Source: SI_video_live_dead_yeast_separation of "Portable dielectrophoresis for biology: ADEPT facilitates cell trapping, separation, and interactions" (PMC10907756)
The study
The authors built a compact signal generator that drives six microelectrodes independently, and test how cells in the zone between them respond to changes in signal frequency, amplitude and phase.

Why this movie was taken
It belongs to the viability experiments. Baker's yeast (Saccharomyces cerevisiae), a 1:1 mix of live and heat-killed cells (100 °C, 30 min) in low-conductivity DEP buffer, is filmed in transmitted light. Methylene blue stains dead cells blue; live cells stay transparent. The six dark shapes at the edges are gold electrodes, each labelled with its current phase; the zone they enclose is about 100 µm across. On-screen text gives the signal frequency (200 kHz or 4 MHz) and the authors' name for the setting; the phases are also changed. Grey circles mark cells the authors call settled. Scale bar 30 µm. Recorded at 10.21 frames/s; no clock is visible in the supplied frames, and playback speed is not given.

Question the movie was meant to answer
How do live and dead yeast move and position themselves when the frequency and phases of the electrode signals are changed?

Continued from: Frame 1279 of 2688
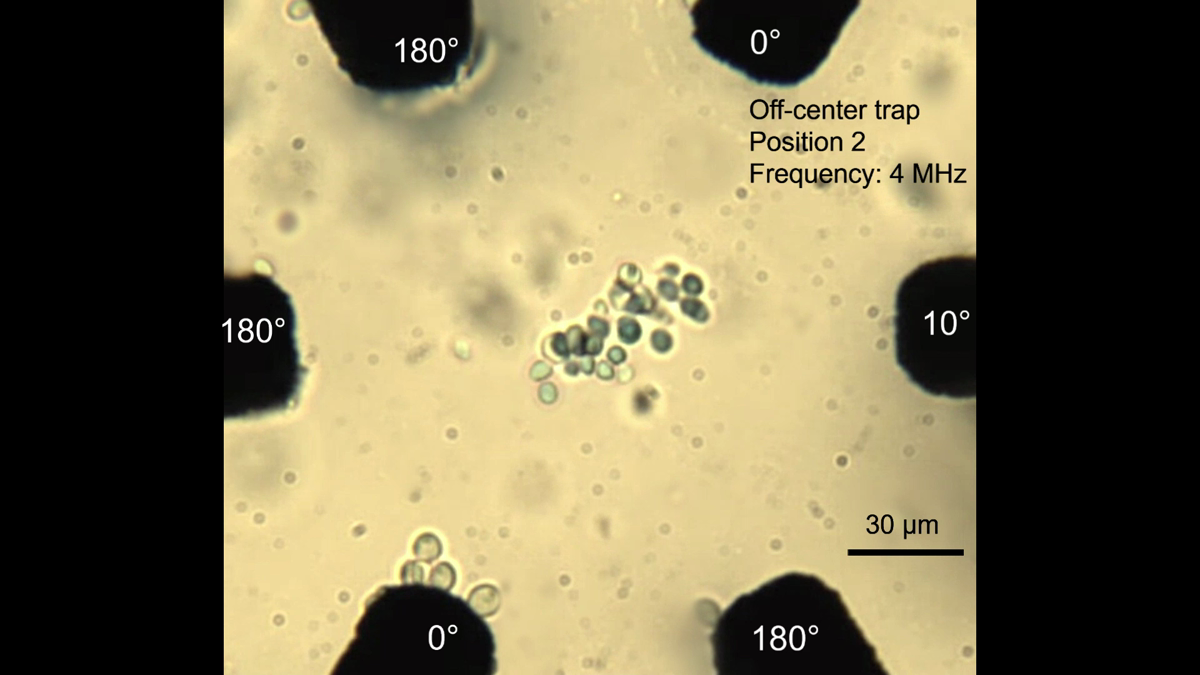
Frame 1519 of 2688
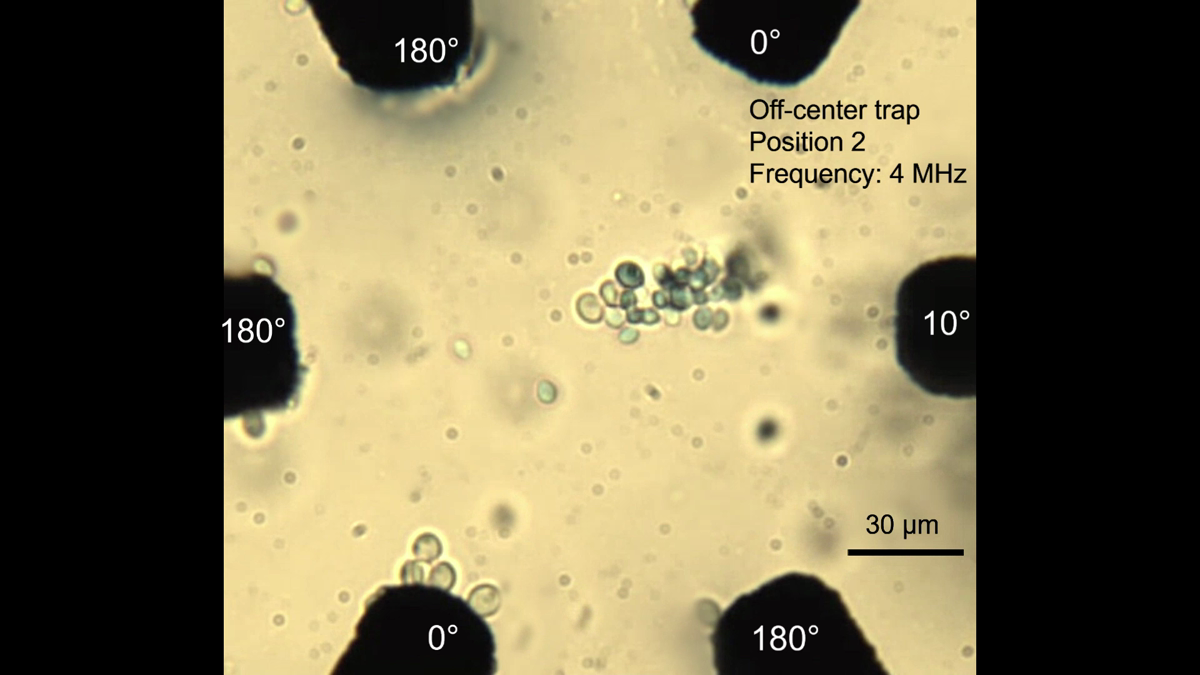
The stained, presumably dead yeast have reached their new field minimum and settle there under negative DEP. The leading cells advance only about 5 µm in the first 12 s, far below the earlier 5 µm/s, while the rear ones close up over the full 23 s. The band splits into two clumps, then merges into one aggregate, as expected if the push fades near the minimum.

The trap also recruits. Out-of-focus dark cells enter between the 10° and upper 0° electrodes at about 3 µm/s and stay blurred on joining, so they probably stack at another height. The trap does not catch them all: one that enters with them passes between the aggregate and the 10° electrode, then travels nearly 30 µm beyond at 3–4 µm/s while coming into focus, and another separates from the aggregate's blurred tail. Flow at their height probably carries them past the weak DEP.

A stationary pale cell, probably one of the settled pair, now looks dark; a stained cell has probably slid over it, rather than the cell dying.

Clear cells hold at the electrodes, and another pale cell appears on the left 180° electrode, consistent with positive DEP. A large pale cell still accompanies the dead, so sorting remains incomplete.

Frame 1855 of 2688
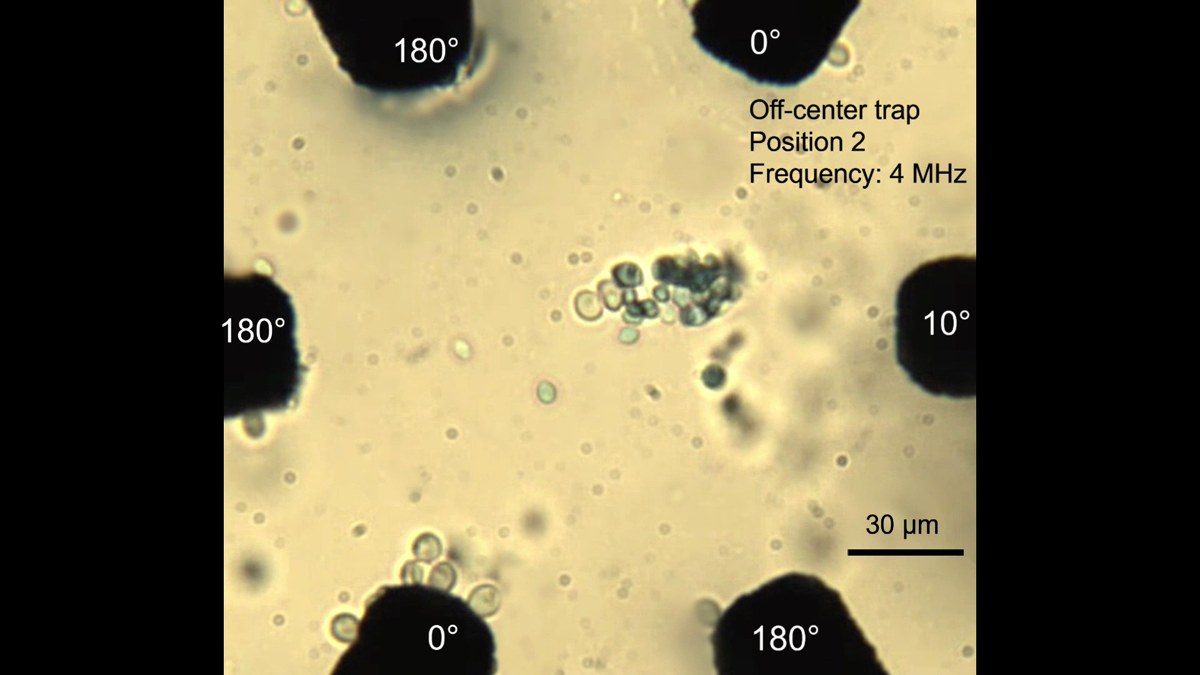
The trap keeps collecting stained, presumably dead yeast under negative DEP. Over 33 s at unchanged settings the aggregate hardly moves but becomes denser. Blurred arrivals on the 10° side reach its rim and sharpen within about 5 s, so they probably sink into it; this corrects my view that they stay at another height.

Not all dark cells obey the trap. One beside the aggregate apparently moves 25–30 µm away at 1.5–2 µm/s while coming into focus, meets another cell, and the touching pair heads back at about 1 µm/s with blurred cells nearby. Dipole attraction probably pairs them. Other blurred dark cells drift toward the lower 0° electrode, and one appears beside its clear cells. This suggests circulating flow, perhaps driven by the field, outcompetes weak DEP at some heights.

Clear, presumably live cells continue to collect: one sharpens onto the lower 0° electrode's flank and another appears at the upper 0° electrode, and both stay, consistent with positive DEP. The large pale cell remains with the dead, so sorting is still incomplete.

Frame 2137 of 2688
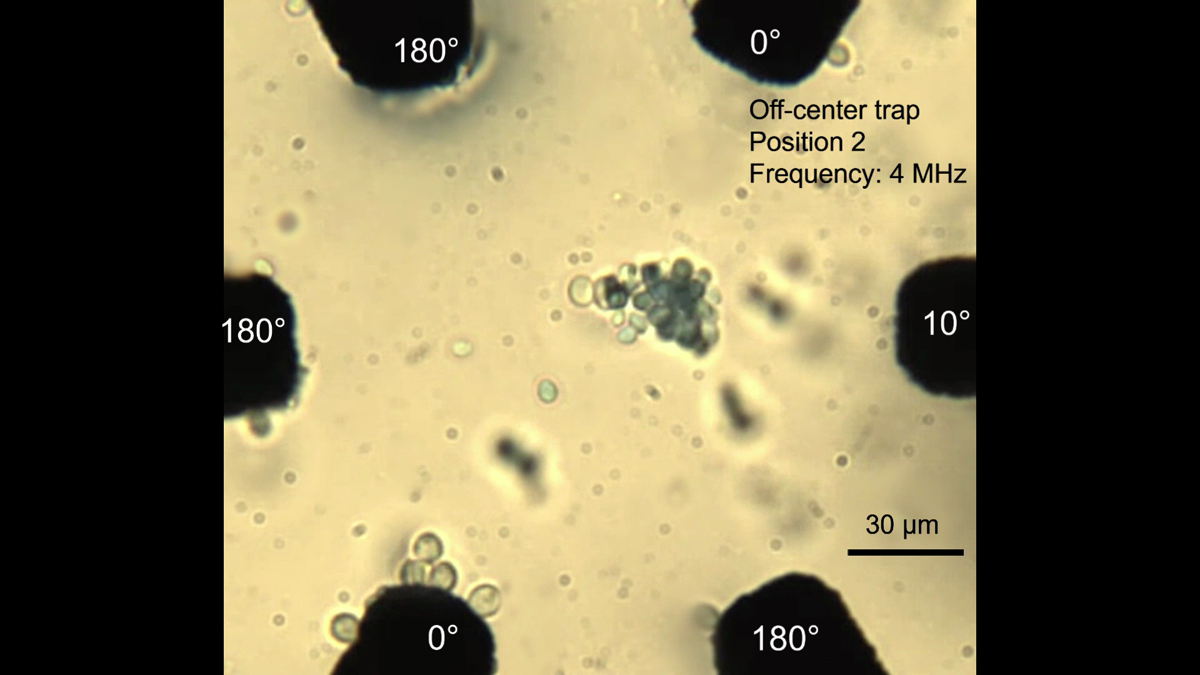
The trap recruits stained, presumably dead yeast in single file over about 28 s. The in-focus stained cell beside the aggregate creeps in at 0.8–0.9 µm/s and joins by about 14 s, with others following at up to 1.7 µm/s and sharpening as they arrive. Farther out, two blurred cells approaching from the 10° side close from about 11 µm apart to touching while turning, supporting attraction between induced dipoles.

Dark cells near the lower 0° electrode also join into a short chain and move inward, at about 0.7 µm/s later on. Their drift toward that electrode was therefore temporary, and circulating flow may bring cells in rather than simply outcompete DEP. The clear cells there stay, consistent with positive DEP.

Only in the last second does the dense part of the aggregate, steady until then, shift about 6 µm toward the old centre, and its cells resolve into a flatter group. So sudden a start, with no arrival to trigger it, is probably another signal switch preceding its label. The large pale cell remains with the dead, so sorting is still incomplete.

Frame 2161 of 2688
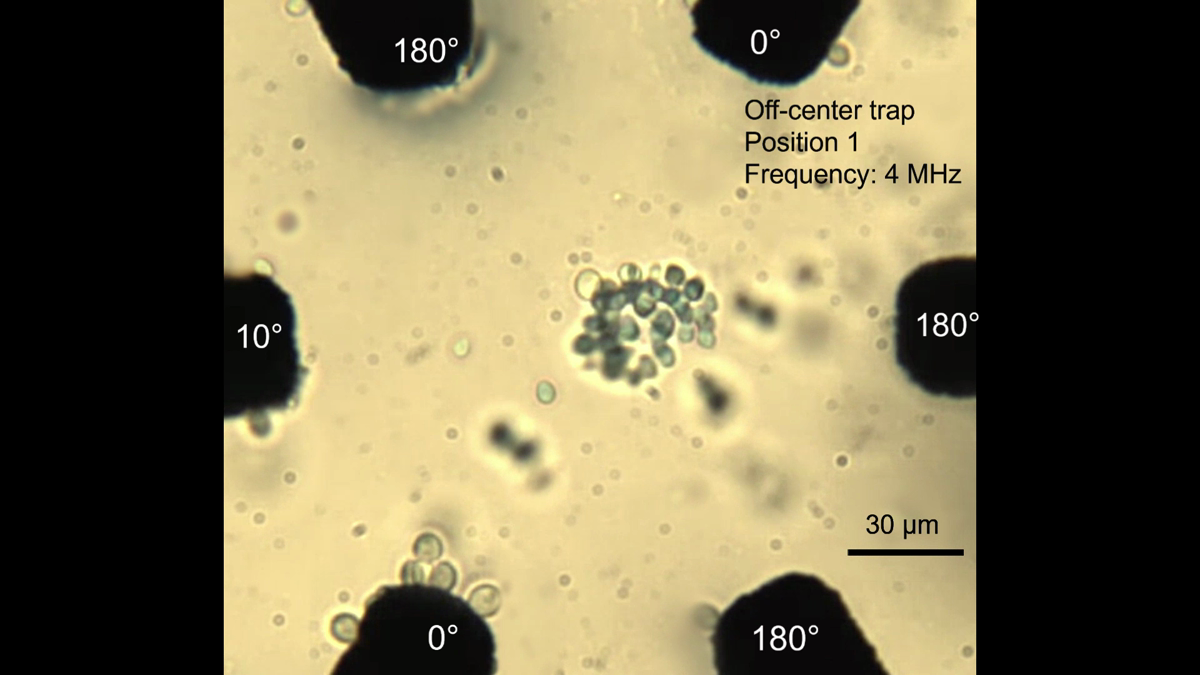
The mostly dead cluster is being pulled apart because its field minimum has swung back toward the gap between the now-left 10° electrode and the lower 0° electrode. Stained cells were heading that way before the label changed, confirming that the late shift was a signal switch. In about 2.4 s the lower leading cells advance nearly 20 µm (about 8 µm/s), whereas the upper row and the faintly stained cells on the 180° side move only about 2–3 µm. The dense pile thins and a clear gap opens within it, suggesting that upper-layer cells slide off while those on the floor are held by friction or adhesion.

The large pale cell also lags at the rear; weaker repulsion or floor contact could explain that. Blurred stained chains move a few micrometres from several sides toward the expected minimum, as negative DEP predicts. Clear, presumably live cells keep their places at the electrodes despite the swap, consistent with positive DEP or adhesion.

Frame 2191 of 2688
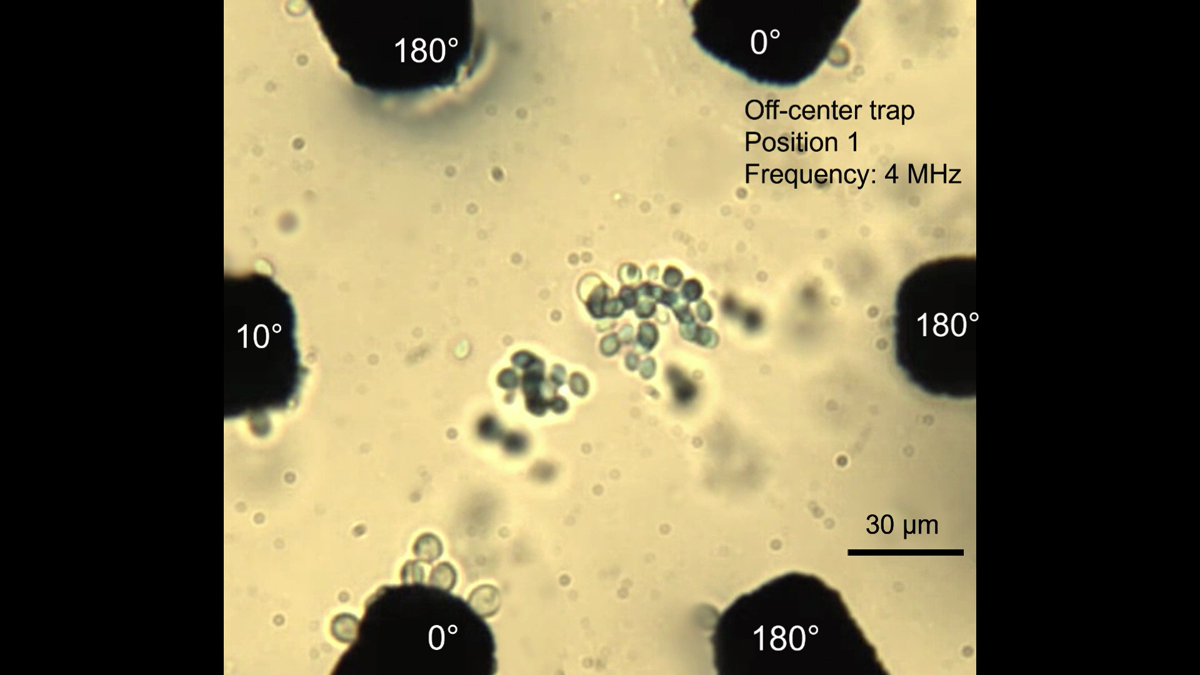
The dead-cell aggregate now splits outright, because only some of its cells follow the new field minimum freely under negative DEP. About ten stained cells leave as a compact raft, covering roughly 21 µm in 2.9 s. They average 7 µm/s but slow to about 3 µm/s at the end, perhaps nearing the minimum. Contact and dipole attraction probably hold the raft together. It slides over the isolated stained cell, which stays put, supporting the idea that the mobile cells ride above those stuck to the floor.

Behind it, the upper row barely moves and the middle cells creep about 4–7 µm. The large pale cell stays too, but most of the laggards are stained, so adhesion or friction explains the lag better than viability.

Blurred dark cells beyond the rear group shift 3–8 µm toward the raft, while a dark pair near the lower 0° electrode moves about 4 µm toward the 10° side. Such convergence fits a trap better than uniform flow. Clear cells remain at the electrodes.

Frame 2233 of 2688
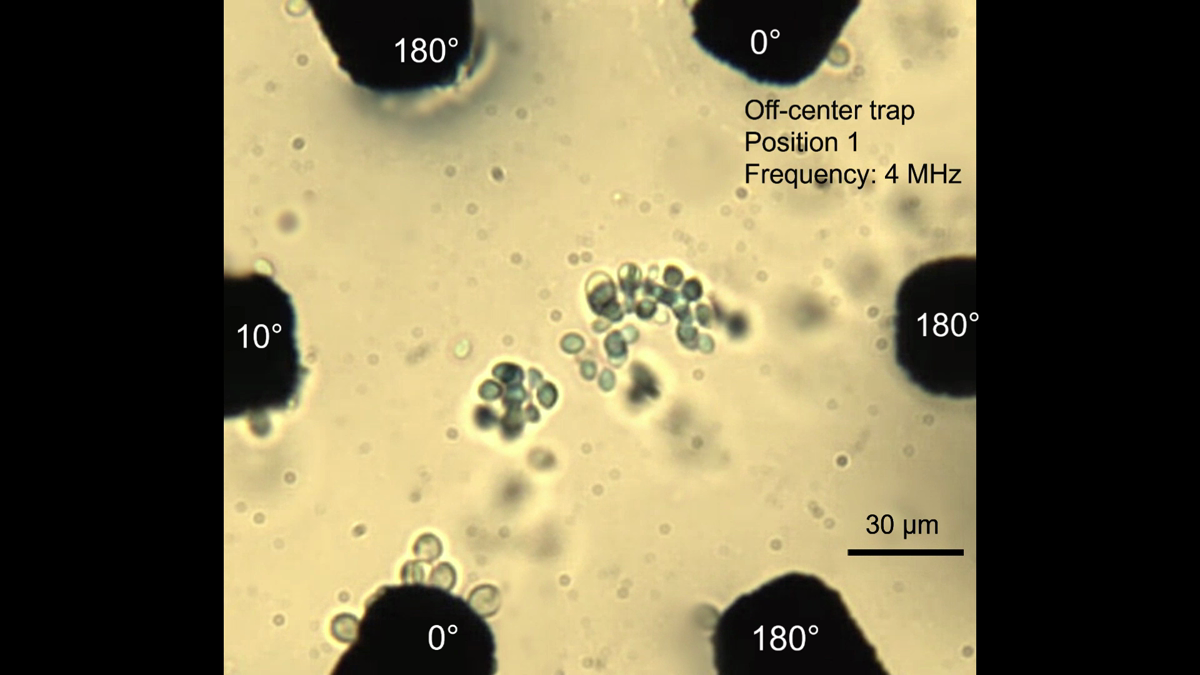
The field minimum is now drawing in cells from several directions, and the leading raft of stained, presumably dead yeast is settling into it. The raft slows from about 2 to 1 µm/s over these 4 s, supporting the idea that the negative DEP push fades near the minimum. The dark, blurred pair hardly moves as the raft closes in, then docks and partly sharpens, probably sinking in and held by dipole attraction.

Behind it, the middle cells detach from the upper row and follow at 2–3 µm/s, faster than before. Friction or neighbours therefore delayed them, rather than the firm adhesion I suggested. A blurred clump beside them keeps pace and resolves into several cells. Another blurred cell near the lower 0° electrode moves about 10 µm inward, so transport remains convergent.

The upper row still holds. Its large pale cell shifts about 2 µm away from the trap and overlaps a stained cell; weak positive DEP or contact attraction could explain that. Clear cells stay at the electrodes.

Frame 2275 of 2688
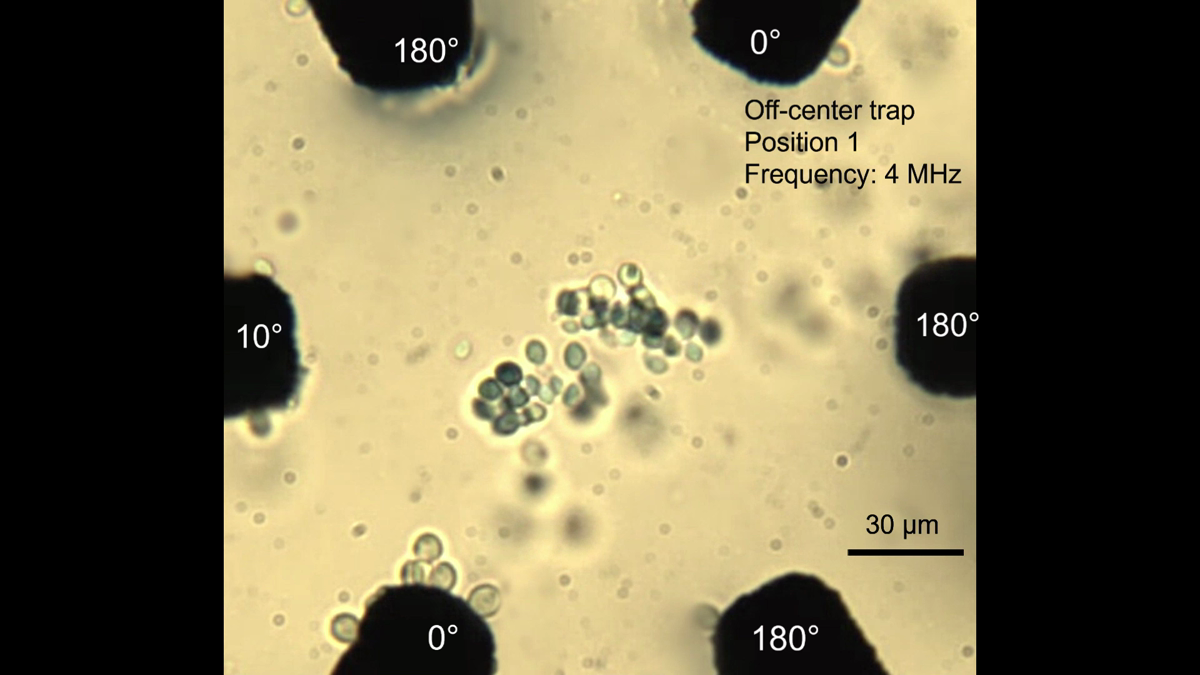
The stained, presumably dead yeast now free themselves from the upper row and follow the field minimum, while two pale cells stay behind at its rear. A stained cell overlapping the large pale one slides off toward the trap within about 2 s, uncovering a transparent cell that hardly moves. Other stained cells then shift several micrometres the same way, so crowding and friction, not permanent adhesion, had held most of the row. This local sorting fits live cells feeling no negative DEP, though pale cells stuck to the floor would look similar.

The leading raft stays put, apparently having reached the minimum. Middle cells keep closing at about 2–3 µm/s, and the smallest reach its edge. The blurred clump covers about 15 µm and overtakes some of them, as expected if cells above the floor meet less friction.

Transport is not wholly convergent, as I suggested: blurred cells near the lower 0° electrode move largely sideways, and one dark cell drifts toward the right 180° electrode, probably carried by flow. Clear cells hold at the electrodes.

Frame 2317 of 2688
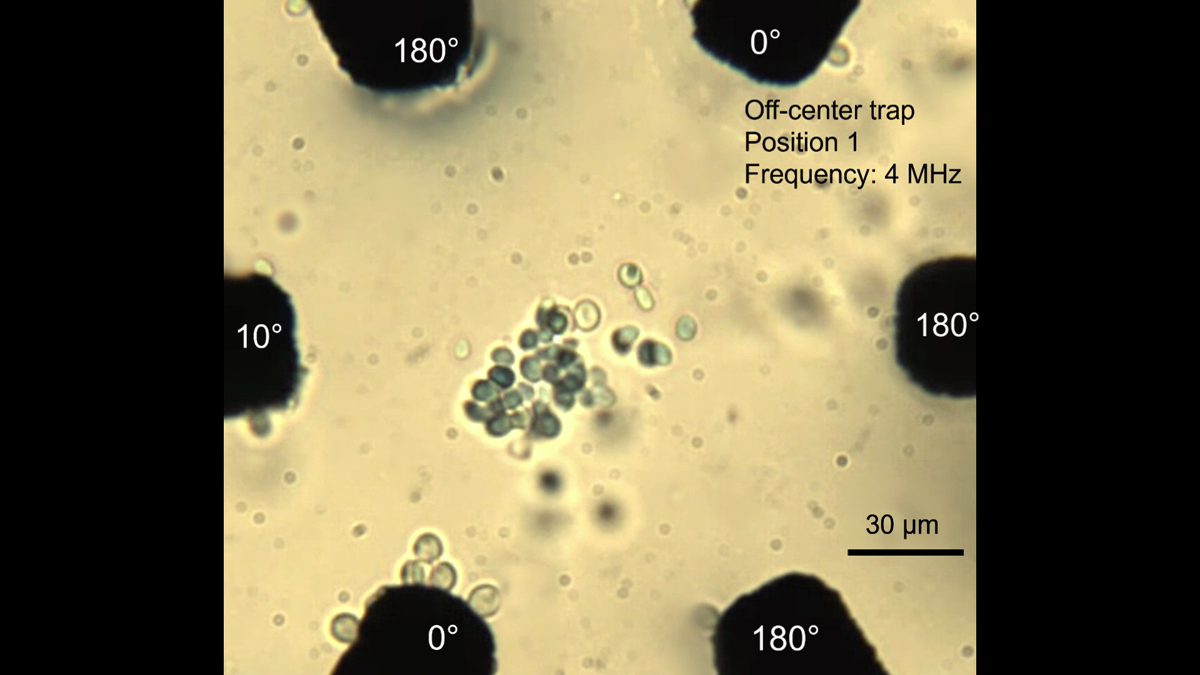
The stained, presumably dead yeast reunite, because most of the held-up upper row is now free to follow negative DEP. Its dense clump covers roughly 25 µm in 4 s, about 6 µm/s, and merges with the middle cells, which creep at about 2 µm/s, and with the nearly stationary leading raft. The clump probably rides above the floor: nearby, a dark cell slides across a faintly stained one that does not move. The lower blurred clump also sharpens as it docks.

The large pale cell now follows by about 7 µm, which weakens my earlier reading that it felt no negative DEP. Departing neighbours could be dragging it, or its membrane may be compromised without heavy staining. The two small pale cells, probably the settled pair, emerge unmoved and still clear, supporting overlap rather than death as the cause of the earlier darkening.

Below the aggregate, blurred dark cells still drift sideways at up to 2 µm/s, so flow probably persists. Clear cells remain at the electrodes.

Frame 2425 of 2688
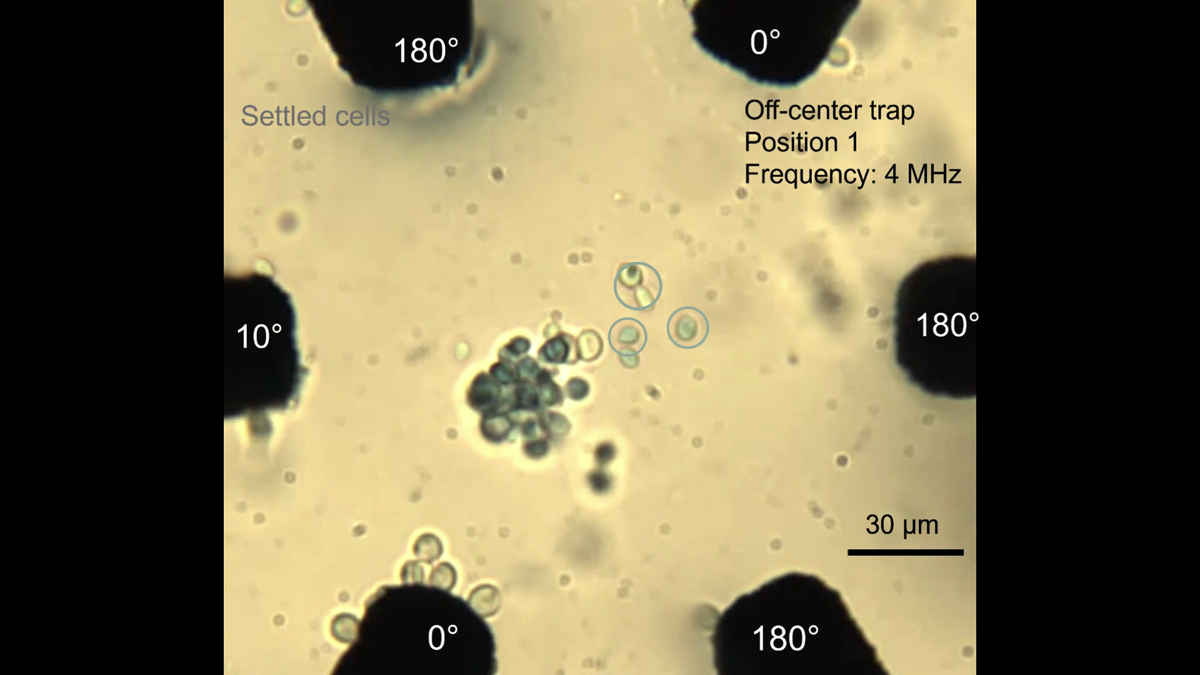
Negative DEP packs the stained, presumably dead yeast into a smaller, darker, probably multilayered aggregate near the field minimum. Two dark cells slide off two faintly stained ones and join it or reach its edge, the larger slowing from about 3.5 to 1–2 µm/s, as expected where the gradient fades. One uncovered cell stays put and is circled as settled. The other creeps about 6 µm and stops against it, suggesting friction or contact rather than permanent adhesion.

Nearer the lower 0° electrode, one blurred cell sharpens and docks. Two others close from about 16 to 8 µm apart, turn and move inward, probably paired by dipole attraction. Their sideways drift was therefore largely a detour into the trap, though a blurred clump still drifts toward the right 180° electrode.

The large pale cell follows another 8 µm in step with its stained neighbour, favouring dragging but not excluding a compromised membrane. Clear cells hold at the electrodes, so sorting is strong but incomplete.

